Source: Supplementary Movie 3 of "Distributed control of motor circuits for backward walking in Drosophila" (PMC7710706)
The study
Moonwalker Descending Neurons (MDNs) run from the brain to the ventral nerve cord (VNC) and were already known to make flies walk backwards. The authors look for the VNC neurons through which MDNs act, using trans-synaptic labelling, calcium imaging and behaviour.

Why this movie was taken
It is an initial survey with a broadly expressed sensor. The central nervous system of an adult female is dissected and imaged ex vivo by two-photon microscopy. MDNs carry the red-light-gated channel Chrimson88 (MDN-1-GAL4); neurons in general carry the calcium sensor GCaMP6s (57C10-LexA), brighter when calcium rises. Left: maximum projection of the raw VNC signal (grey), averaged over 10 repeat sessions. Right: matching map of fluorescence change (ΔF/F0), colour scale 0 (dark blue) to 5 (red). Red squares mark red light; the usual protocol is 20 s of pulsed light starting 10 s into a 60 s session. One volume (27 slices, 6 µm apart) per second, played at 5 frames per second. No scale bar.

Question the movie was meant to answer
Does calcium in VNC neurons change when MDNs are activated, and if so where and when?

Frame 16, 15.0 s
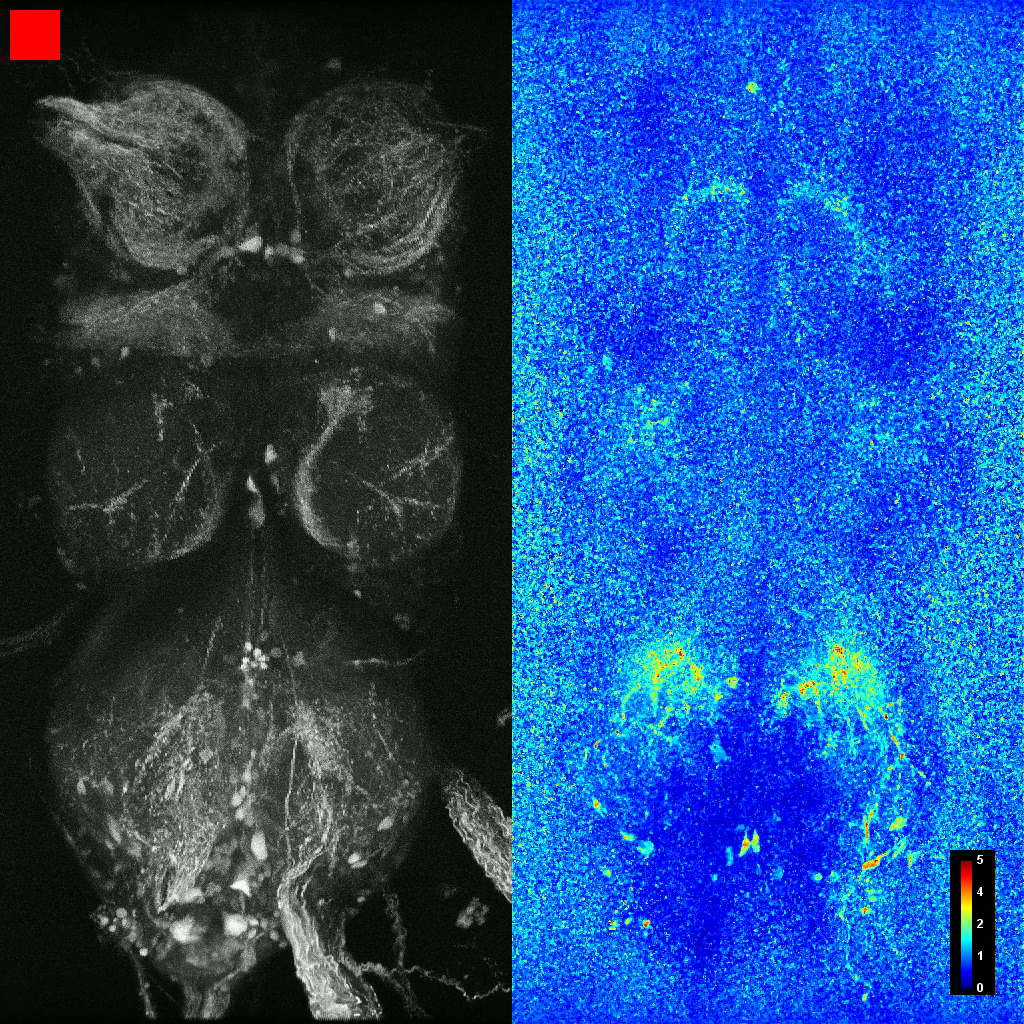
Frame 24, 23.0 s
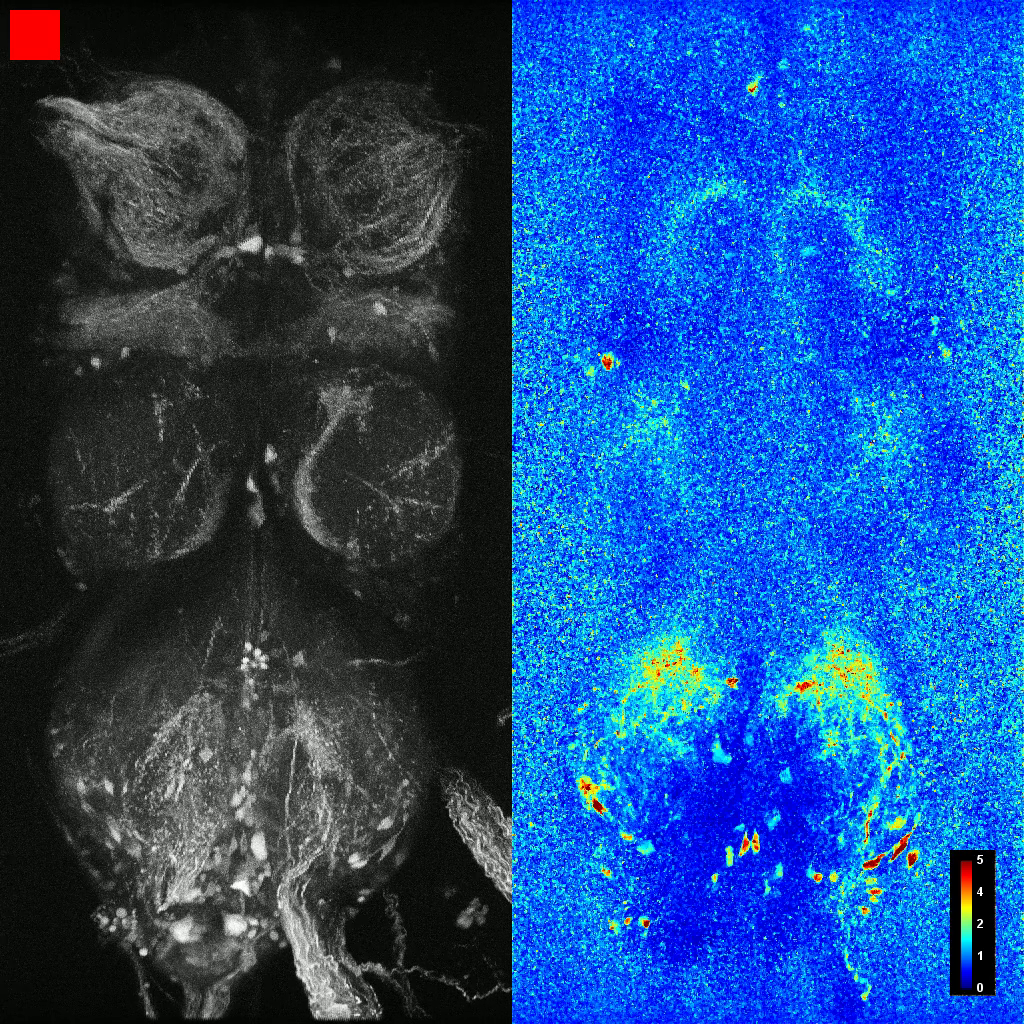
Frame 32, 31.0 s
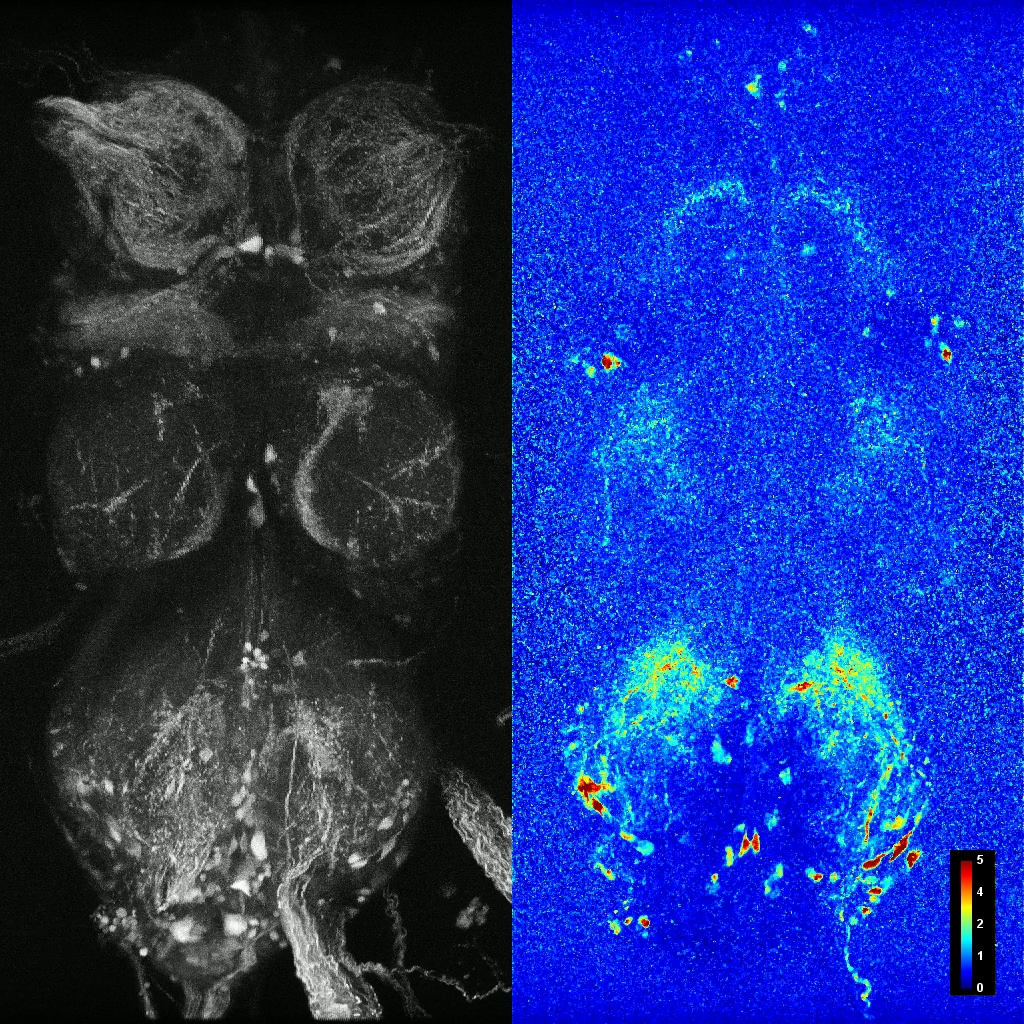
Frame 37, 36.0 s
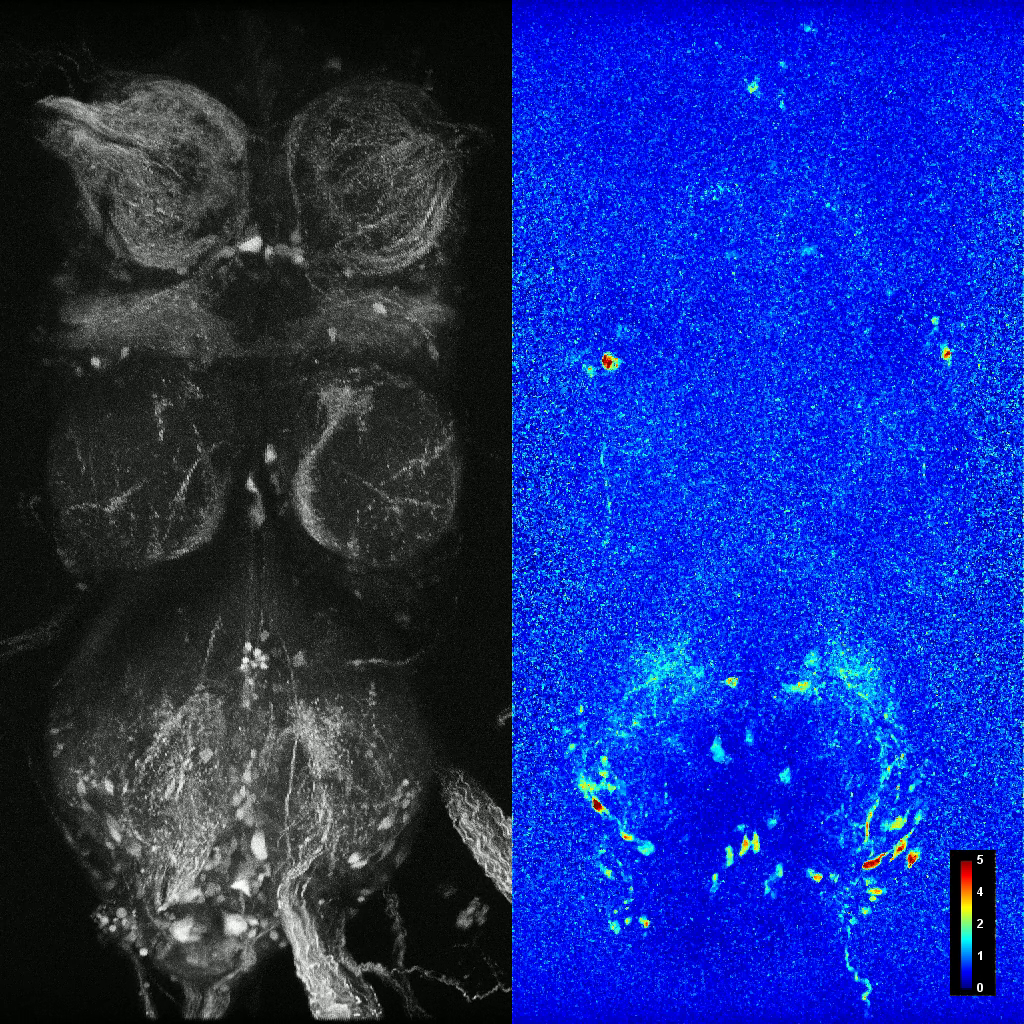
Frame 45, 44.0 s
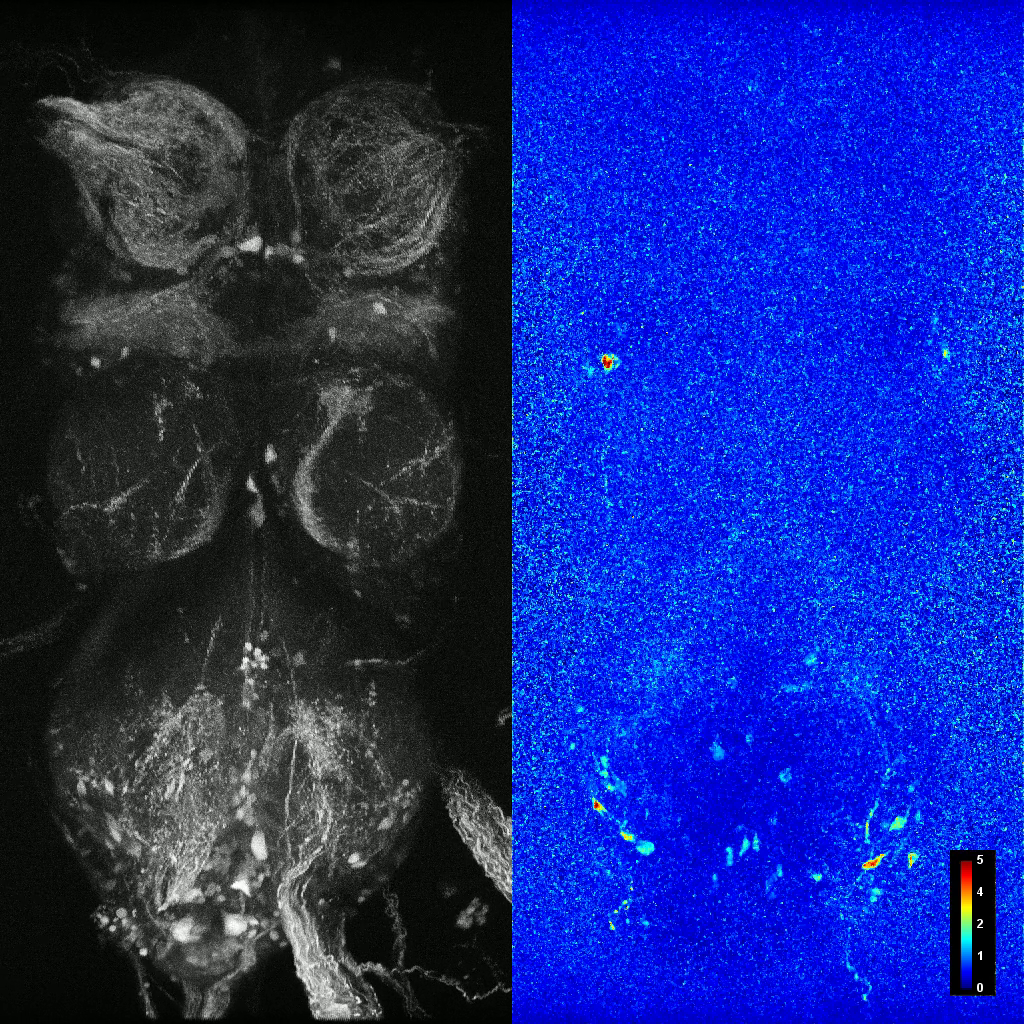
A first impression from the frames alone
One cell body locks at a fixed calcium signal during the light and ignores light-off. Frames: the soma reaches about 2 in ΔF/F0 by 15-16 s and still looks the same at 59 s, while adjacent somata climb to saturation and then clear. Established: a fully bound sensor or a bright-baseline cell gives a flat, modest ratio. Inference: three explanations remain open: sensor saturation over a very heavy calcium load, failed calcium extrusion in an injured cell, or a true persistent state such as plateau potential or latched firing, which could act as a memory of the backward command. Because ten sessions are averaged and the pre-light map is flat, the cell must either recover between sessions or carry its elevation partly into F0.

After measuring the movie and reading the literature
One fly neuron stays bright after the light
In one dissected fly nerve cord, 1 of 168 measured spots, a single cell body, brightens within about five seconds of switching on the backward-walking command neurons and keeps 93% of its rise 29 s after the light goes off; a calcium sensor near its ceiling is the likeliest cause but was not tested directly.

The tests that would name the cause cannot be run here: no sensor maximum, no single sessions, no separate slices, no second pan-neuronal animal. What follows is a firm observation with an inferred explanation.

When the backward-walking command neurons are lit, many cell bodies around the hind-leg neuromere fill with calcium and then empty. One, on the side away from the nerve stump, does not. Of 168 responsive points it alone keeps more than 90% of its rise at 56-59 s (93%); 4 keep more than half, 10 more than 30%, and the median is 9%. It reaches 90% of its step by frame 16. The raw image agrees (92%). In-plane movement and clipping are absent; focus is untested. It is not quite locked: the raw signal loses about 14% of its step after light-off.

A sensor near its ceiling is my best guess, at about even odds. If the touching elongated soma is passed through a saturating curve fitted on frames 1-31, it predicts the later plateau to about 2 grey levels, where a linear copy misses by 13. The exponent matches published cooperativity.

Several measurements go against this. The same test fails from 4 of 7 source somata, and only the elongated neighbour fits both halves well. Seventy-one points rise further in ΔF/F0, and 65 of those decay normally. For so modest a rise to be the ceiling, the sensor must be 35-40% full at rest, or background must inflate the baseline. An early plateau is not special either: 14 equally early points decay (all). Clearing such a load in the 15 s gap would also need high peak calcium.

The averaged baseline is flat from the first frame, so no carried-over decay is seen, although a steady raised baseline would be invisible. A permanent switch in one session is possible only in session 9 or 10. Prolonged graded activity, or a latched state that resets, remains open. "Memory of the command" is untested.

Neither of the two other calcium movies has such a cell, but their sparse lines probably omit it. The paper appears to show the cell as an activated spot in Fig. 3b without a time course; its published traces fall after light-off, and Supplementary Fig. 2 plots maxima only. The nearest paper I opened, PMC7787663, already reports activity outlasting optogenetic drive in the fly brain. What remains new is one unidentified soma in one nerve cord.

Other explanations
Prolonged graded after-activity or slow clearance without a full sensor, about 20%. For: 10 of 168 points keep more than 0.3 and a beaded process keeps about 0.6. Against: no other point is this flat.
Latched firing or plateau potential that resets before the next session, about 15%. For: flat level well below the largest responses, which suits a fixed intermediate state as well as a ceiling. Against: slow decline of 14%; needs a reset within the 15 s gap; no electrical evidence.
Raised resting calcium or a damaged cell with poor extrusion, about 8%. For: a sensor ceiling at this amplitude implies a raised baseline. Against: no decay across frames 1-9. A permanent single step fits the raw averages only if it fell in session 9 or 10, with a change of at least 480 displayed grey levels.
Imaging laser sustaining the cell through Chrimson, about 2%. Cross-excitation of another red-shifted opsin is documented; nothing rises in frames 1-10.
Movement, focus or clipping, about 5%. In-plane drift and clipping tests were negative; z-shift untested.

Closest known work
Nearest opened: PMC7787663. Pan-neuronal GCaMP6s in the female fly brain; 2-5 min of pC1d/e activation leaves activity lasting at least 5 min after light-off in some cells and not others. Same: sensor, optogenetic drive, mixture of transient and persistent cells. Different: brain, social neurons, longer stimulus, many animals. Left as new here: one unidentified hind-neuromere soma in one animal, after 20 s of MDN drive, followed for 29 s.
PMC6197219 (passages opened): MDN activity in the cord of behaving flies, not MDN targets after light-off.
PMC5138832 (passages opened): high affinity and slow kinetics of GCaMP6 distort calcium time courses.
PMC12831606 (passages opened): imaging laser cross-activates a red-shifted opsin in mouse cortex.
PMC13001486 (searched inside): only a reference-list passage was returned.
PMC8298091: abstract opening only.

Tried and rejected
Detector or display clipping. In-plane drift. Permanent one-session latch in sessions 1-8. Fig. 3b as a test between sessions: a periodic kernel sees only the session mean. Exponential clearance of 20 s or longer in a periodic Hill model: at most 1.5 ΔF/F0 and a sloping baseline. Early plateau as a mark of saturation: withdrawn, since 14 points are as early and decay normally. Neighbour remap as general proof: withdrawn, failed from 4 of 7. Linking the beaded process to this soma: not established. High fractions in Movies 5 and 7: colour-bar errors.

